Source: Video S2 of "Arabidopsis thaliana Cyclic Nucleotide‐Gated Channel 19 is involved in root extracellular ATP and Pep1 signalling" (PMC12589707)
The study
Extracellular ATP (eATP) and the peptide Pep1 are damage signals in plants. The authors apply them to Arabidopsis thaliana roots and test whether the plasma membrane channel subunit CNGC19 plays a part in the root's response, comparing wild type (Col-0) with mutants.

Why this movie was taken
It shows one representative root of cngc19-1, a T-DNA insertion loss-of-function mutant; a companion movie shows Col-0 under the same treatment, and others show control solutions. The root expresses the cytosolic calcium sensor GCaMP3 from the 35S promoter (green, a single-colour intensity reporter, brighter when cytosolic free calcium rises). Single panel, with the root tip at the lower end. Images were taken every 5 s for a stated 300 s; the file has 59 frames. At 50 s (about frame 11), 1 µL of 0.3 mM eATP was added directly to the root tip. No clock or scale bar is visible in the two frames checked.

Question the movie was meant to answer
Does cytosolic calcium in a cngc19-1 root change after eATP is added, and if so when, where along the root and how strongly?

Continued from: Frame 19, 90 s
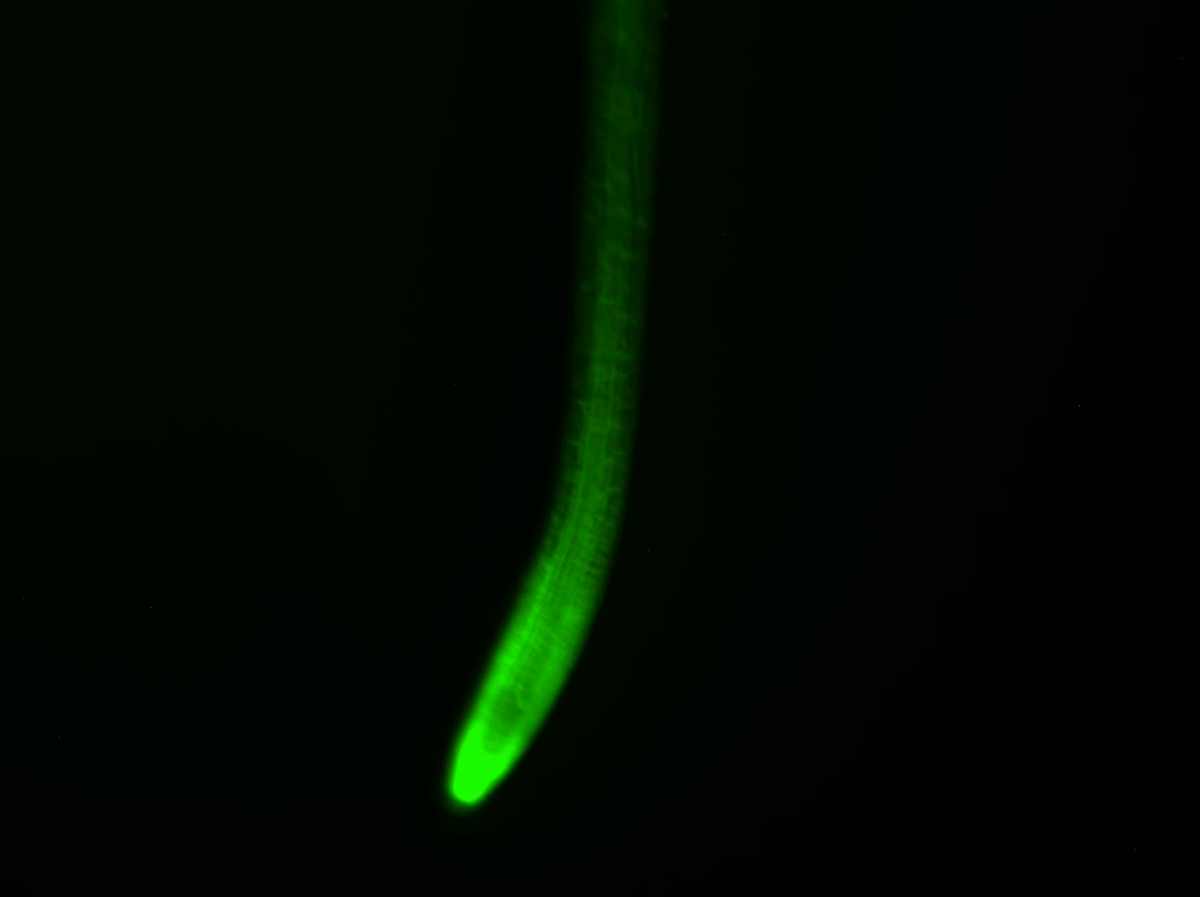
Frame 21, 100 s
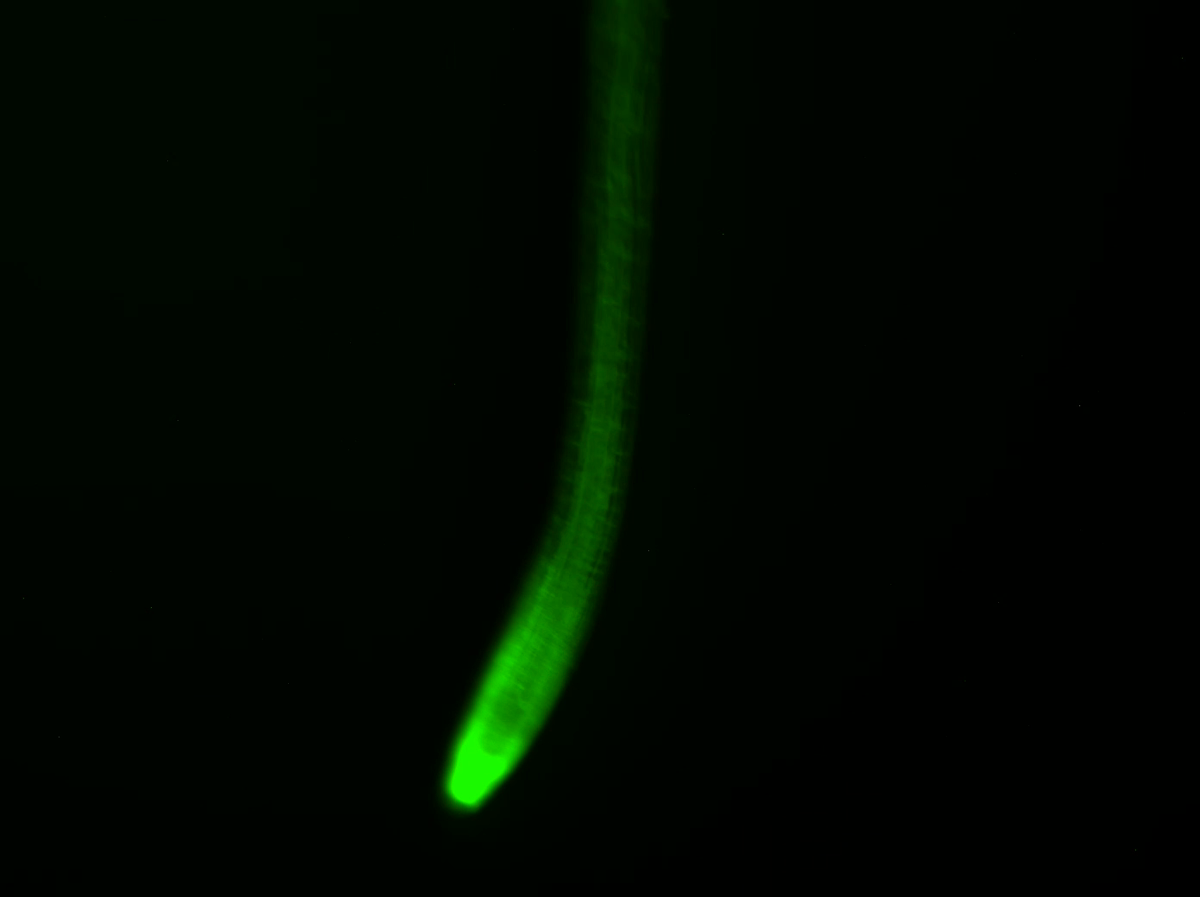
The root is recovering everywhere except the extreme cap, 40 to 50 s after the drop. GCaMP3 fades in both 5 s steps, most visibly in the transition zone and upper meristem. The later-peaking flank stays the brightest part of the meristem but loses signal from its shootward end. Clearance by pumps and exchangers therefore probably still exceeds influx there, without CNGC19. The older root dims only slightly.

The outermost cap is still gaining signal, about a fifth more than at 90 s, though more slowly than before. It is thus the last region to respond, and influx there still exceeds removal while cells one or two hundred micrometres or less behind it recover. The distal shell and inner cap remain clipped over almost the same area, so calcium may be falling unseen beneath that limit.

No region that has already peaked clearly rises again. In other work, Arabidopsis roots often give two ATP-induced calcium peaks, the later one falling between about half a minute and two minutes after treatment (PMC10286661), so a second rise could still come. Its absence so far cannot yet be put down to the mutation.

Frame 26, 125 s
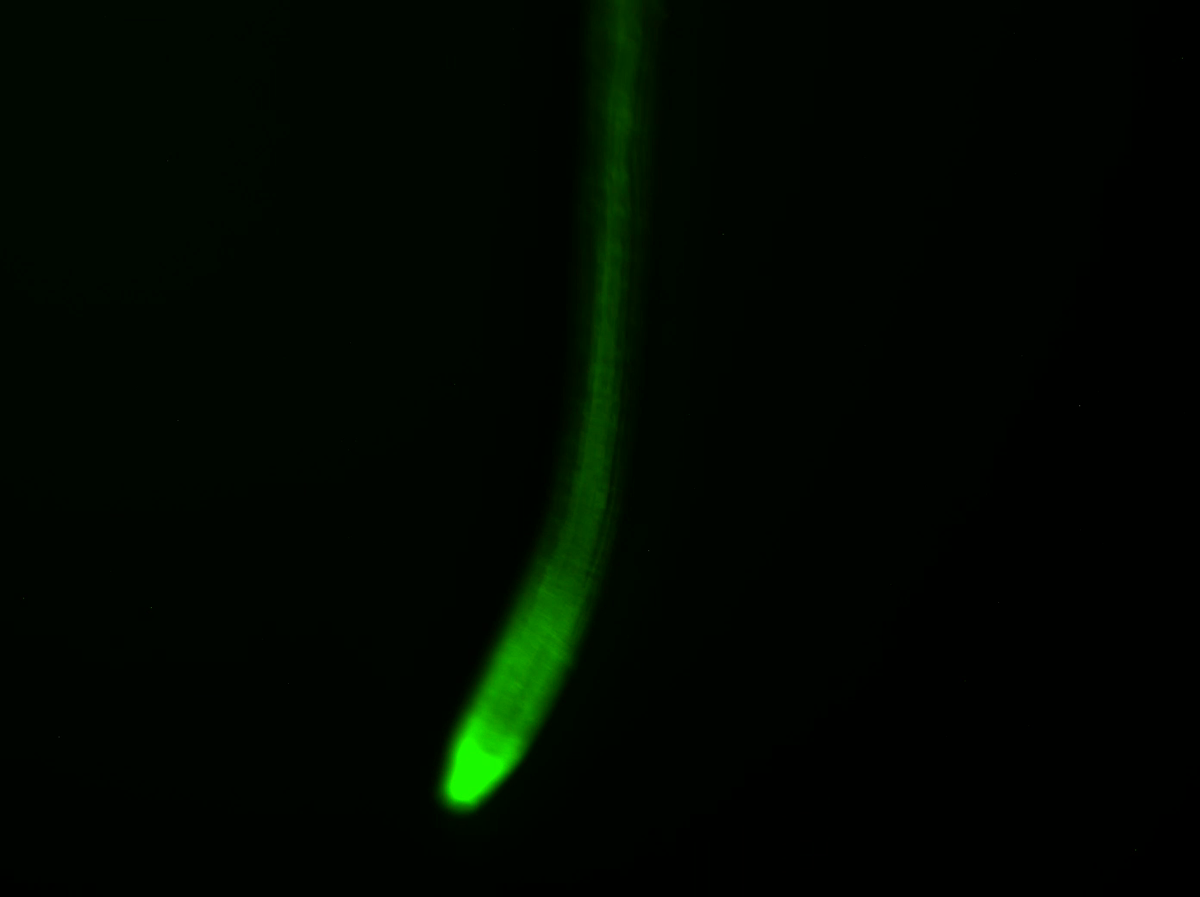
The meristem's calcium recovery is slowing toward a plateau, 50 to 75 s after the drop. GCaMP3 in the later-peaking flank fades mainly by about 115 to 120 s, then barely changes, so the two flanks become nearly even and the core stands out less as a dim pocket. This suggests that the extra influx on that side has largely ended, leaving removal and residual entry closer to balance. Much of the core's earlier contrast therefore probably came from high calcium in the surrounding cells.

The older root keeps dimming, especially in its outer layers, leaving the central files as a narrower band. Calcium clearance there fits, but softer focus also reduces the outer signal, so its rate is uncertain.

The extreme cap reaches its maximum at about 105 to 110 s, almost a minute after the drop and some 40 s after the meristem, then begins to fall, so removal has now overtaken influx even in the last cells to respond. The inner cap and distal shell remain clipped over nearly the same area, hiding any decline. No clear second rise or renewed spread has appeared without CNGC19, though a later one remains possible.

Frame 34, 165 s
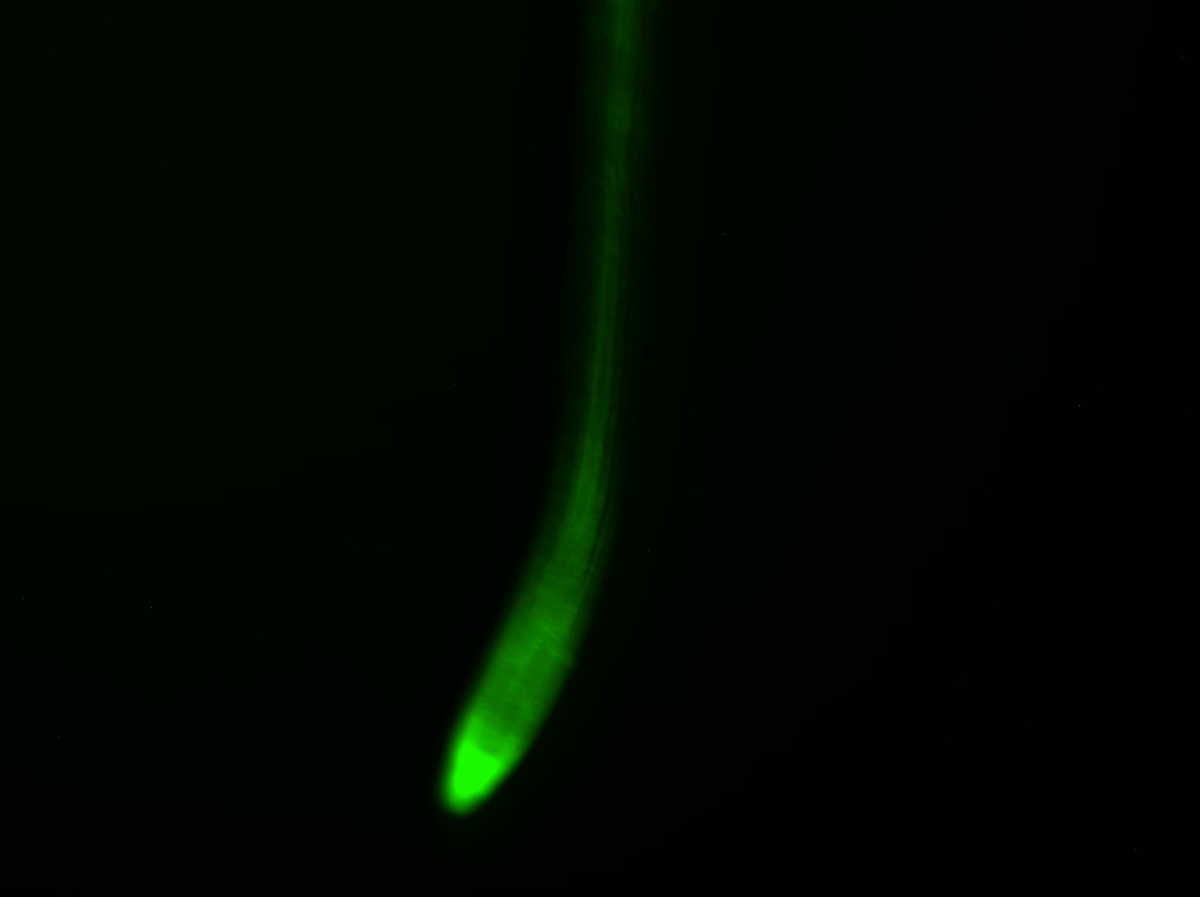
Cells in the central files of the elongation and transition zones give a small second calcium rise, 75 to 115 s after the drop. GCaMP3 there stops falling at about 115 to 125 s, climbs by 10 to 30%, and peaks progressively nearer the tip: about 130 s at its shootward end, 145 to 150 s midway, and 155 to 165 s close to the upper meristem. It covers nearly two root widths in 35 s, far slower than the first response. The outer layers rise less, and the root is still, so movement does not explain it. A signal relayed along the inner tissue is plausible; so is a late echo of the mechanical disturbance, since roots given only salt also show late second rises in their older tissue.

Elsewhere recovery continues. The meristem fades slowly and fairly evenly, so removal probably still exceeds a small influx. Bleaching can account for little of this, because the salt-treated mutant's meristem stays near its starting level for minutes. The clipped area in the distal shell and cap shrinks by about a quarter, so calcium is probably falling there too. The older root dims further, its central files outlasting the outer layers. A weak second rise thus occurs without CNGC19; a Col-0 root under ATP shows a larger one, but these are single roots.

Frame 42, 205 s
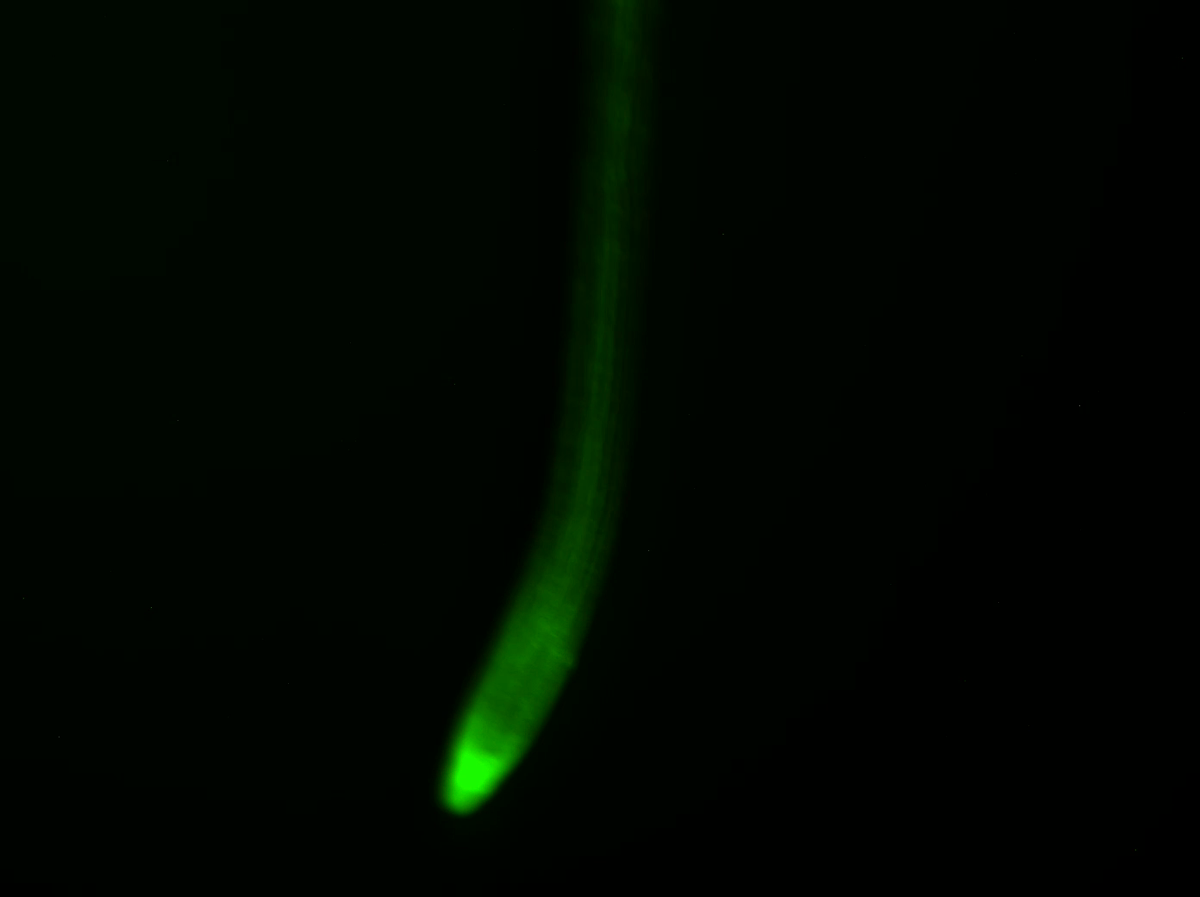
The small second calcium rise in the central files now subsides, 115 to 155 s after the drop. GCaMP3 in the elongation and transition zone files falls back by about a third, and the meristem fades gently without any step, so removal probably still exceeds influx in both. Bleaching is probably a minor part, since the salt-treated mutant's meristem loses only a few percent by five minutes. The distal shell and inner cap drop further below clipping, leaving the clipped signal more confined to the cap, where a further fall would be hidden.

The older root's central files stand out less, for two reasons: they lose signal, and from about 185 s the outer layers around them stop fading and begin to regain it. Summed across the root, the stretch behind the transition zone stops dimming at 175 to 185 s and is about 15 to 20% brighter by 205 s. A focus change could make the outer layers clearer but should not add signal overall, so a slow new calcium rise in outer cells is possible, though unproven. No moving front marks it.

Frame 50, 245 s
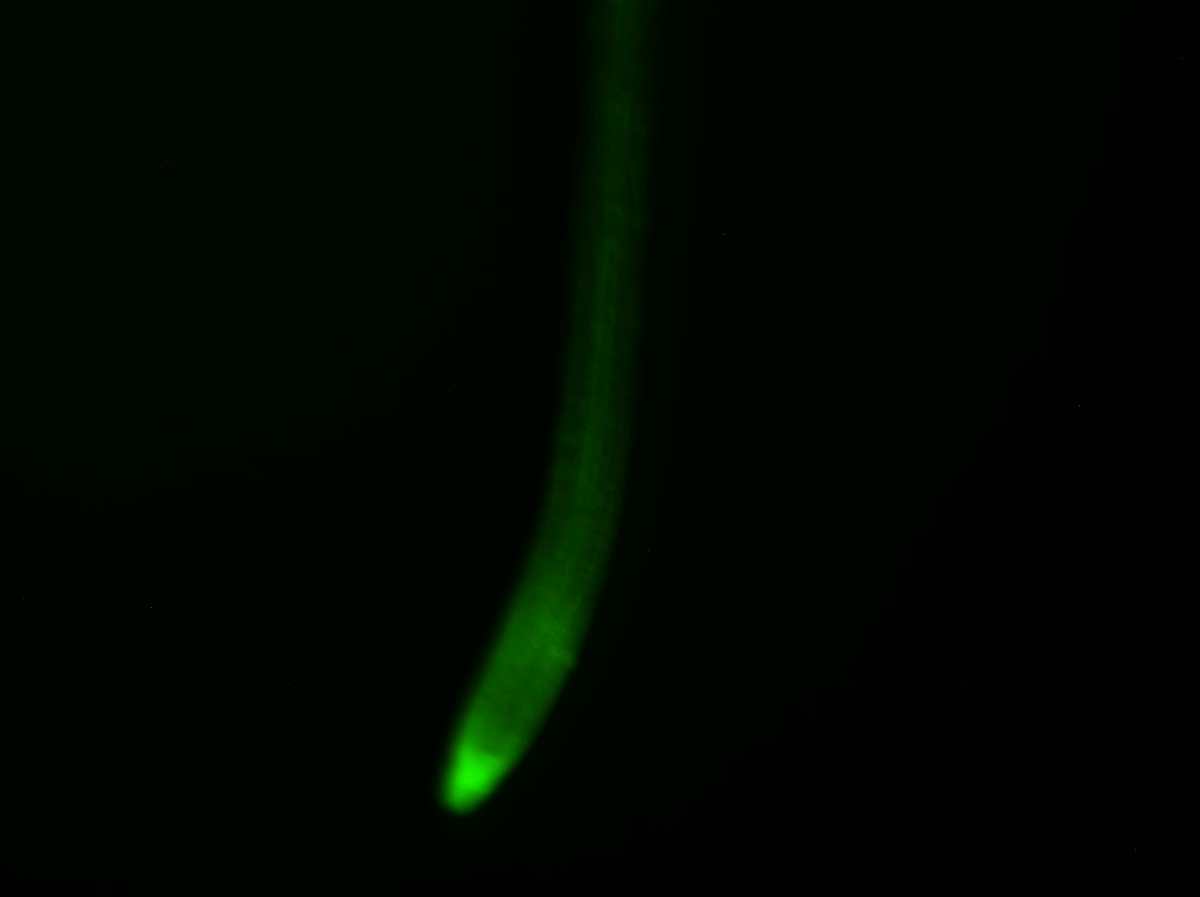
Calcium is now probably falling visibly in the cap itself, 155 to 195 s after the drop. GCaMP3 gradually drops out of clipping from the extreme apex inward, and by 245 s even the brightest patch, toward the cap's junction with the meristem, lies just below the limit. The outermost cap loses about a fifth of its signal. This decline suggests that at least part of the prolonged cap signal was an ATP-evoked rise rather than just a bright resting level. Influx is probably waning as ATP is diluted or hydrolysed, or as receptors desensitise, while pumps keep clearing calcium without CNGC19.

The meristem continues its slow tail, losing more near the cap than near the transition zone. In the older root, the central files lose contrast mainly because the outer layers around them brighten slowly while the files themselves hardly change. The summed signal just behind the transition zone creeps up by roughly a tenth, which a focus shift alone should not produce, so slow calcium entry in outer cells remains possible. It has no travelling front and is much weaker than the first response.

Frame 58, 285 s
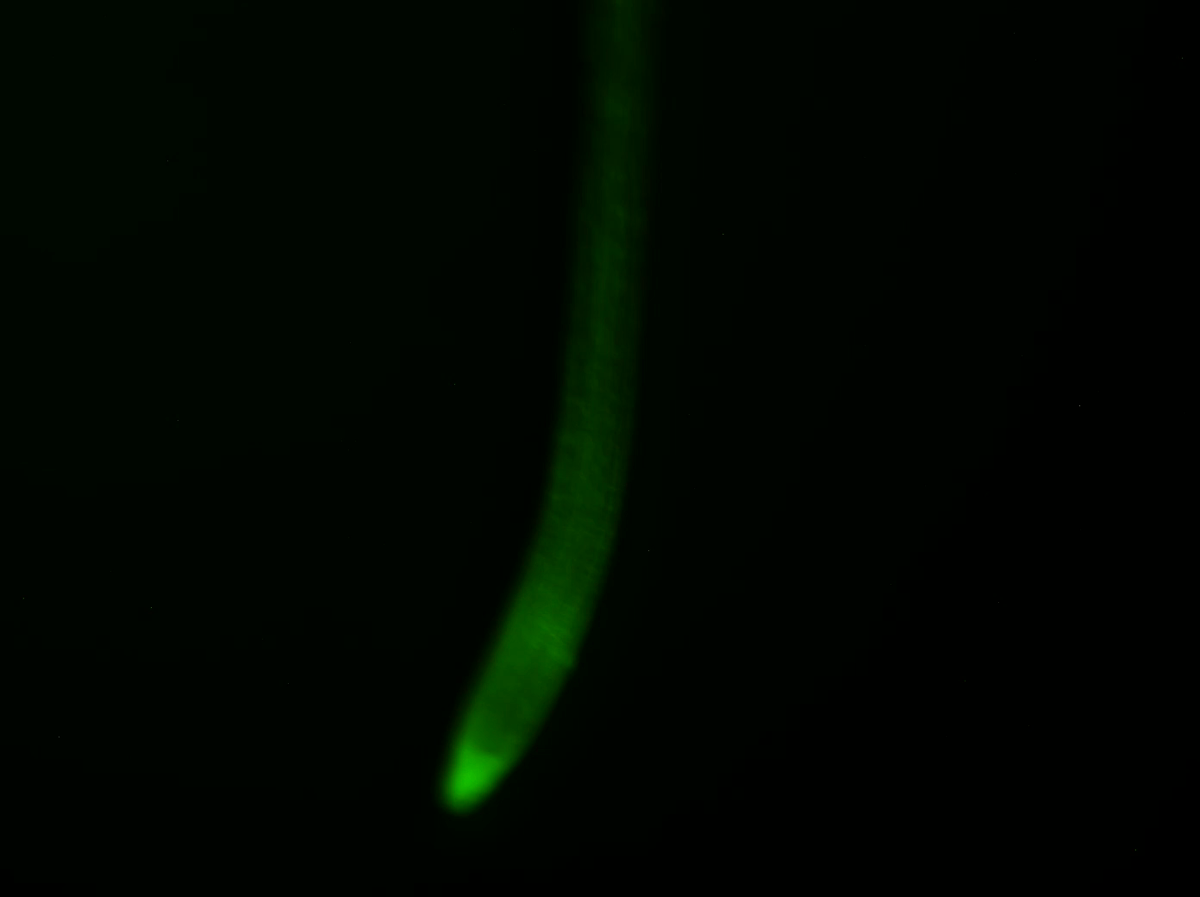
The cap's calcium is probably still falling, 195 to 235 s after the drop, and with clipping over the decline can now be followed directly. GCaMP3 at the cap's brightest point falls steadily, by about a quarter over these 40 s. Waning influx and continued removal by pumps and exchangers would explain this. The cap again stands out from a moderate meristem, the same ordering as at rest, so some of its remaining brightness probably reflects cell type or sensor level rather than lasting ATP signalling.

The distal meristem next to the cap is falling nearly as fast, by about a fifth, so removal still exceeds influx there; the upper meristem barely changes and is probably closer to balance. The older root's outer layers keep brightening slowly, most just behind the transition zone, so its central files now barely stand out. No front moves along it.

By nearly four minutes, without CNGC19, the tip has shown a strong early rise, a late response of the extreme cap and a slow decay, with one weak second rise in the central files behind the meristem. Whether any of these is weakened needs replicates and Col-0.

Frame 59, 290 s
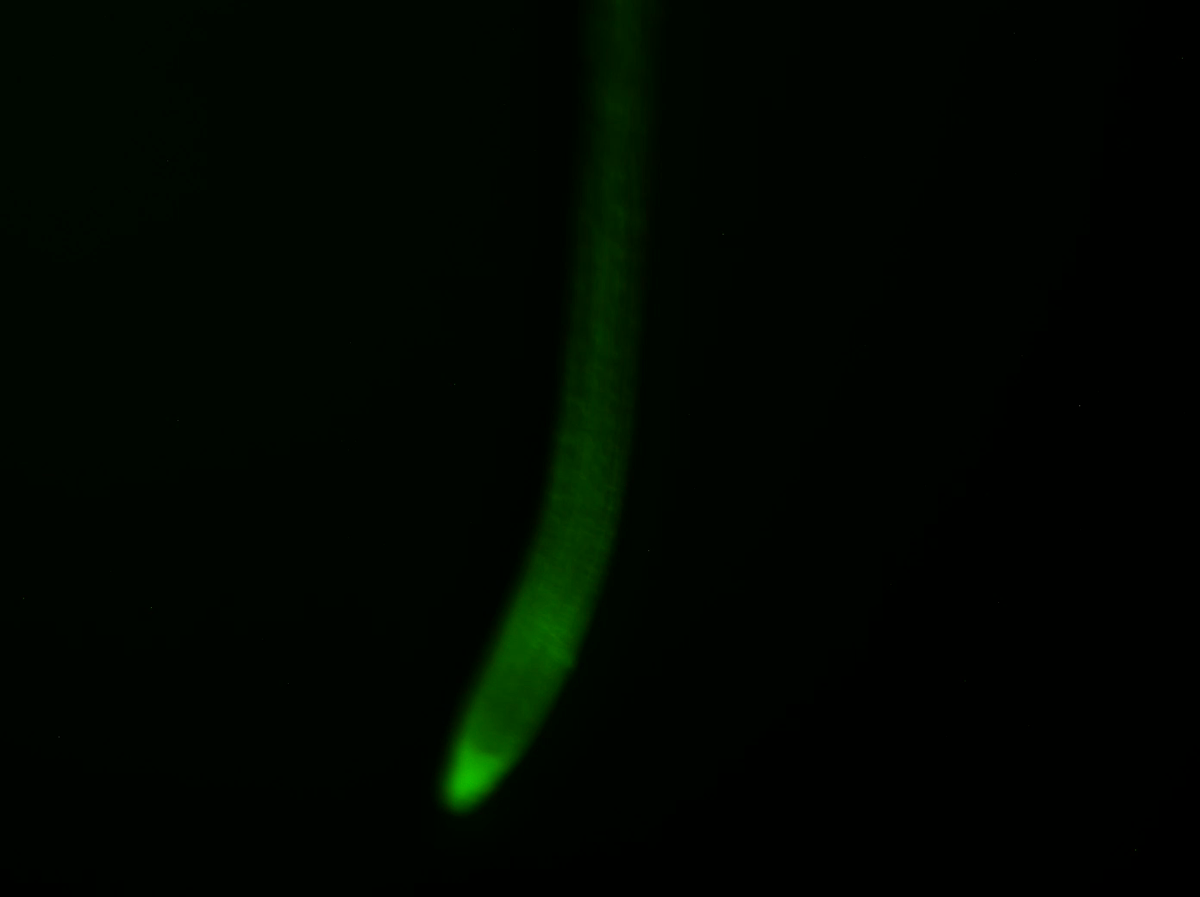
Calcium in the cap is probably still falling over this last 5 s, 240 s after the drop, while the rest of the root shows no clear change. GCaMP3 at the cap's brightest point drops another 3%, the same step as in the preceding frames; the meristem keeps its slightly dimmer core and the older root stays faint, with changes near frame-to-frame flicker. Removal therefore still slightly exceeds influx at the tip and is probably close to balance elsewhere.

The movie ends with the resting order of brightness restored but not the resting levels: the cap's brightest point and the upper meristem are about 1.5 times their starting signal, the distal meristem about 1.25 times and the older root nearly twice. An intensity-only signal and changed focus leave open how much of this is calcium. Without CNGC19, ATP was followed by a strong tip rise within 5 to 10 s, a response throughout the meristem by about 20 s, a late rise of the extreme cap peaking near a minute, and then decay, with one weak second rise in the central files. Other channels probably carry at least part of this entry. Clipping hid the peak, so how much CNGC19 normally contributes depends on Col-0.

